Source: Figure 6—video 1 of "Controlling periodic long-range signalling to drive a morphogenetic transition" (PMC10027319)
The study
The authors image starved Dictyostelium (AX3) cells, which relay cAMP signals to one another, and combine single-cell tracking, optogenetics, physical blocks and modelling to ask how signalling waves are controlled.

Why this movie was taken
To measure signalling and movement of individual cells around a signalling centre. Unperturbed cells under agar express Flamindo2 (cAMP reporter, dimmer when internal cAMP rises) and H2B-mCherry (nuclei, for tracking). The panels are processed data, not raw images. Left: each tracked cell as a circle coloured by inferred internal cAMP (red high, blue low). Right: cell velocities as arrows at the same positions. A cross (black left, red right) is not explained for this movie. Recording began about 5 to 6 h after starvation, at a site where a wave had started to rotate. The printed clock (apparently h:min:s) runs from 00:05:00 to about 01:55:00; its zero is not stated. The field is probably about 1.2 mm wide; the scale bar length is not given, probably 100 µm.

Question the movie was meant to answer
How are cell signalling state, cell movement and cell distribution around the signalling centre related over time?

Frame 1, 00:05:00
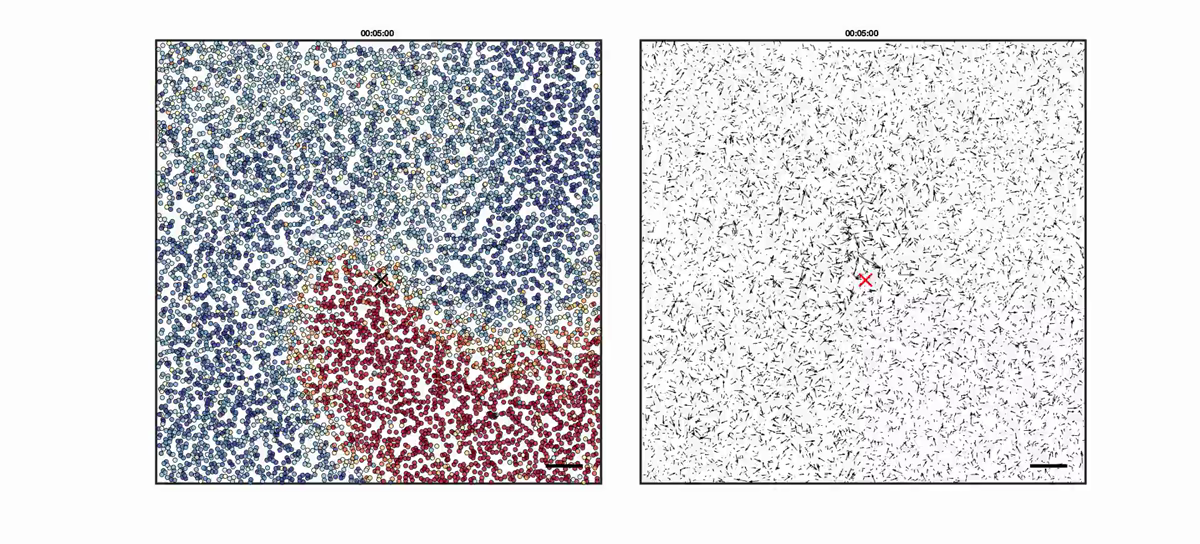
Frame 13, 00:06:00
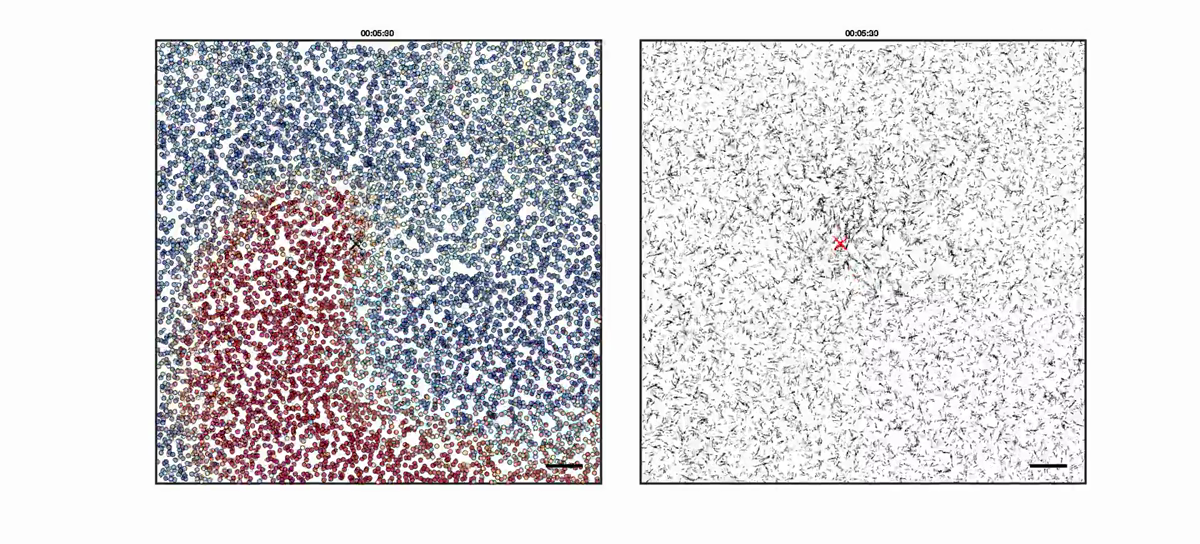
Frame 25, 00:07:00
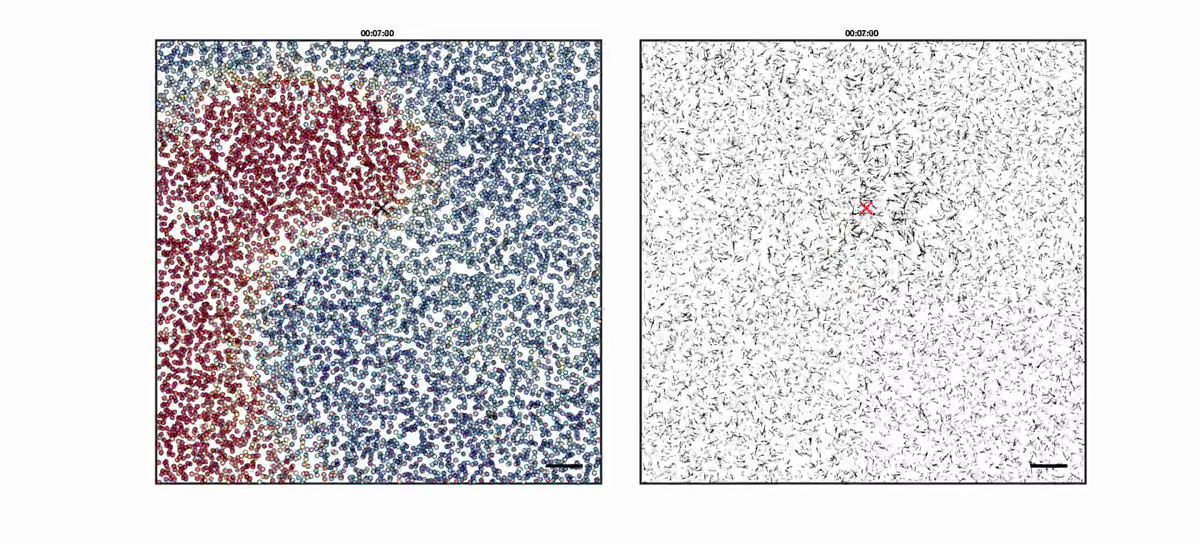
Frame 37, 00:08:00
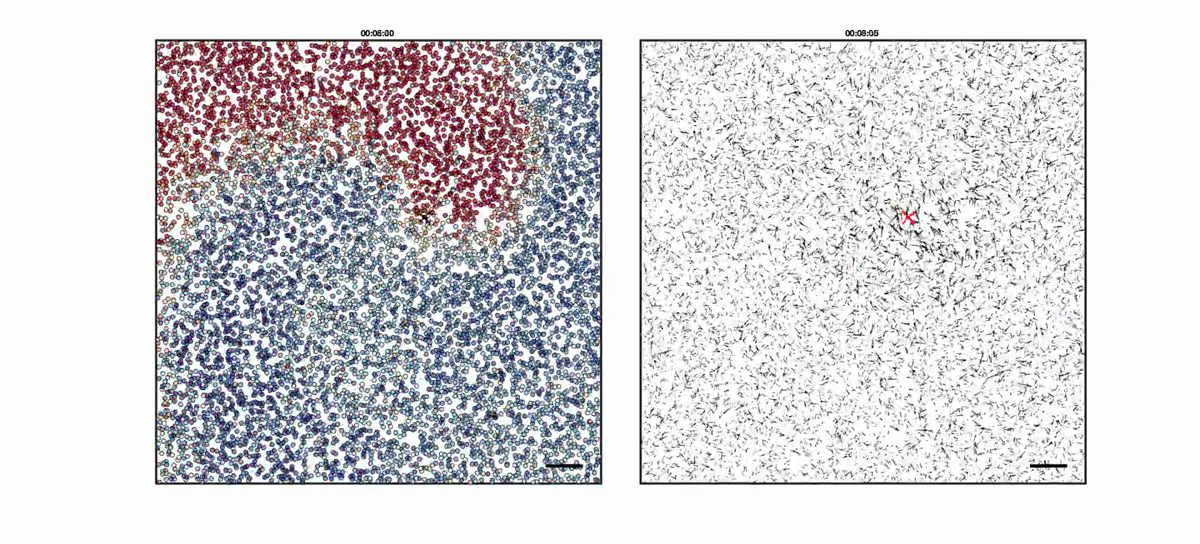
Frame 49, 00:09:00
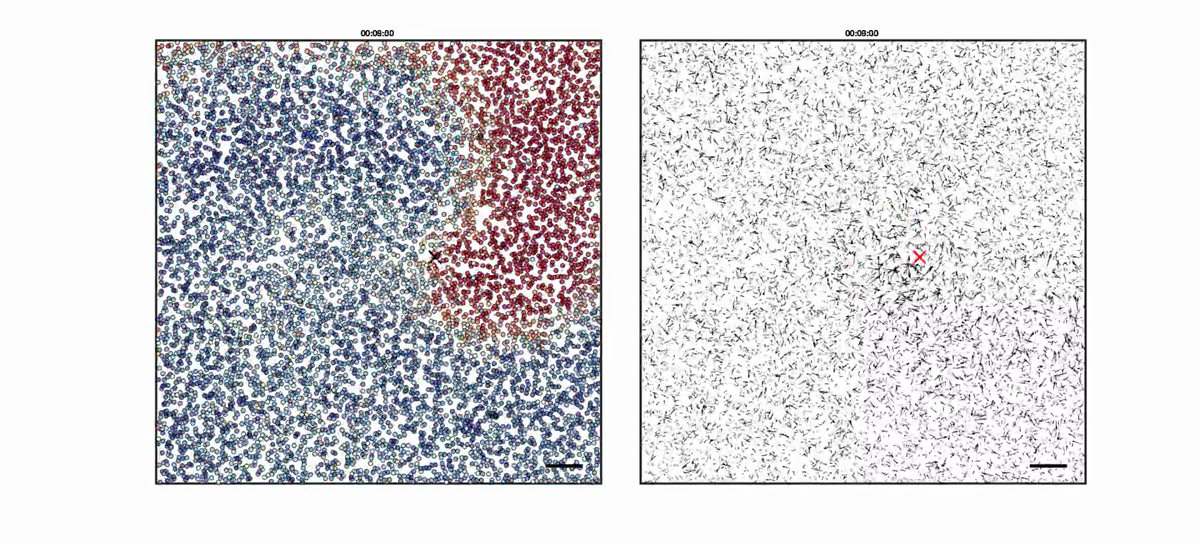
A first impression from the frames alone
Organised motility starts at the rotor core and reaches distant cells later, although the same pulse train crosses both. Seen: fast cells cluster beside the tip from the start. At matching phases, fast, parallel movement is confined near the core at frame 340, is broader at 453, and reaches the field edge as a band by 566 to 642. Yet the rotor drives the whole field at one rhythm, so outer cells have received nearly as many pulses at the same interval. Pulse number and frequency alone therefore do not explain the spatial delay. Inference: slower fronts near the core may give cells a longer rising gradient, the rotating tip may provide a persistent tangential cue, or central cells may mature earlier or differ in density. Cell state and stimulus shape may both matter.

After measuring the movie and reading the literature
Cells near the spiral core speed up first
In two recordings, amoebae within about 0.2 mm of the core of a rotating cAMP wave move faster than distant cells from the start, circling against the wave; in the recording measured in full, distant cells catch up over the next hour in order of distance although they get almost the same number of pulses, while movement toward the centre does not start at the core first.

What cannot be shown comes first. No test here separates cause from correlation: wave speed and radius change together, and imposed waves of equal period but different speed would be needed.

What is seen is clear. In the first ten minutes, arrow ink per cell at the wavefront, a proxy for speed, exceeded the 95th percentile of outer sites in 56 of 56 sites within 190 µm of the core, 42 of 59 at 190-270 µm and 15 of 85 at 270-350 µm. Sites farther out reached a fixed level in order of distance: 132 of 135 scorable sites at 190-350 µm came before the median site beyond 450 µm. The lag is about 15 min over 400 µm, while every zone beyond the innermost core received about 26 pulses at nearly the same interval. Relative to each zone's own rise, half-times differ by only 2-3 min, so this is a graded level on a shared rise and not a spreading edge. This ordering was measured in one experiment.

Direct displacement in the other panel shows what the early movement is. Near the core, cells circulate against the wave. Movement toward the centre is similar at all radii and not core-first, although it lags somewhat at the edge. A second experiment repeats the early counter-rotation, the arrow gradient and the lack of core-first inward drift, but its arrow gradient is not density-corrected and had not levelled by its end.

Density is not the early reason: it was not higher at the core, and density-matched sites keep the gradient. Front speed is a strong correlate of speed in space: about 110-190 µm/min beside the core, about 310 at the edge, as the paper's own core and arm values suggest. Published imposed waves guide cells only within a window of wave speed, and the outer fronts start near its fast limit. The authors' simulation with constant excitability also has more arrow ink near the core, without density correction.

Several results go against front speed as the whole account. With time included, radius predicts speed slightly better, and front speed adds almost nothing to alignment. At matched front speed inner cells keep an advantage. At fixed front speed alignment rises several-fold with time. A lasting or earlier-maturing core population therefore remains possible.

The paper reports growing motility with wave number, core versus arm wave speed, and circling near the core. In the parts read it does not compare onset with radius. The pieces are known; the combination is a modest new case.

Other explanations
CORE CELLS DIFFER OR MATURE EARLIER (0.25). For: the radius effect left at matched front speed, and radius outperforming speed. Against: inward drift is not core-first; in Fig 5D core and arm fall near one wave-speed/period curve, though that concerns relay and partly other experiments. No maturity marker; not excluded.

ROTATING CUE AT THE TIP as a separate cause (0.12). For: the early excess is mainly counter-rotation. Cannot be separated from slow fronts here.

LOCAL DENSITY (0.05). Against: at 5-15 min density 1.05 innermost, 1.17 at 110-190, 1.13 at the edge while ink differs two-fold; density-matched sites keep the gradient (0.123 at 110-150 vs 0.066 at 550-700 µm). In the repeat core density rises sooner (0.38 vs 0.32 at 23 min), so density may help later.

PULSE NUMBER OR PERIOD ALONE (0.03 for the spatial difference). Both nearly equal across radius; pulses before recording are unknown. Period stays a strong candidate for the rise in time, as the paper argues.

DISPLAY OR MEASUREMENT ARTEFACT (0.05). Arrow overlap lowers crowded core values late and cannot make an early excess at equal density; drift from the other panel and a second experiment agree.

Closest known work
Nearest opened: PMC10027319 (source). Same data; reports motility per wave number away from the core, core versus arm wave speed, and the core velocity field with circling cells. Left as new: onset ordered by radius at equal pulse count (one experiment), and the early excess being counter-rotation and not inward drift (two experiments).

PMC4272253, Nakajima 2014 (passages opened): imposed cAMP waves guide isolated cells only within a window of wave speed. Same dependence; no rotor, radius or developmental time.

PMC10865387 (passages opened): abstract states proximal cells move inward and relay outward. General centre-first picture, no rotor measurement.

PMC5396852 and PMC2699541 (search openings only): collective aggregation model; developmental-path differences and spiral positions, which bears on the maturation rival.

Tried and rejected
Density matching did not remove the effect. Front-speed matching reduced but did not remove it. Quadrant split: not one-sided; 2 adjacent-bin inversions of ink order (top, left), and alignment order is noisier. Order relative to the radial direction misled early (edge -0.07) and in the repeat showed no core-first order (core-side bins near or below zero throughout), because core-side motion is tangential; replaced in the main movie by the front normal. Reporter rise time (1.28 vs 0.46 min) not used, since the 86 µm window inflates it for slow fronts. Innermost 60 µm alignment unreliable (moving singularity, crowding); innermost ink falls late and never shows the rise seen elsewhere. My earlier wording that inward drift starts 'almost everywhere at once' was too strong and is narrowed to 'not core-first'.

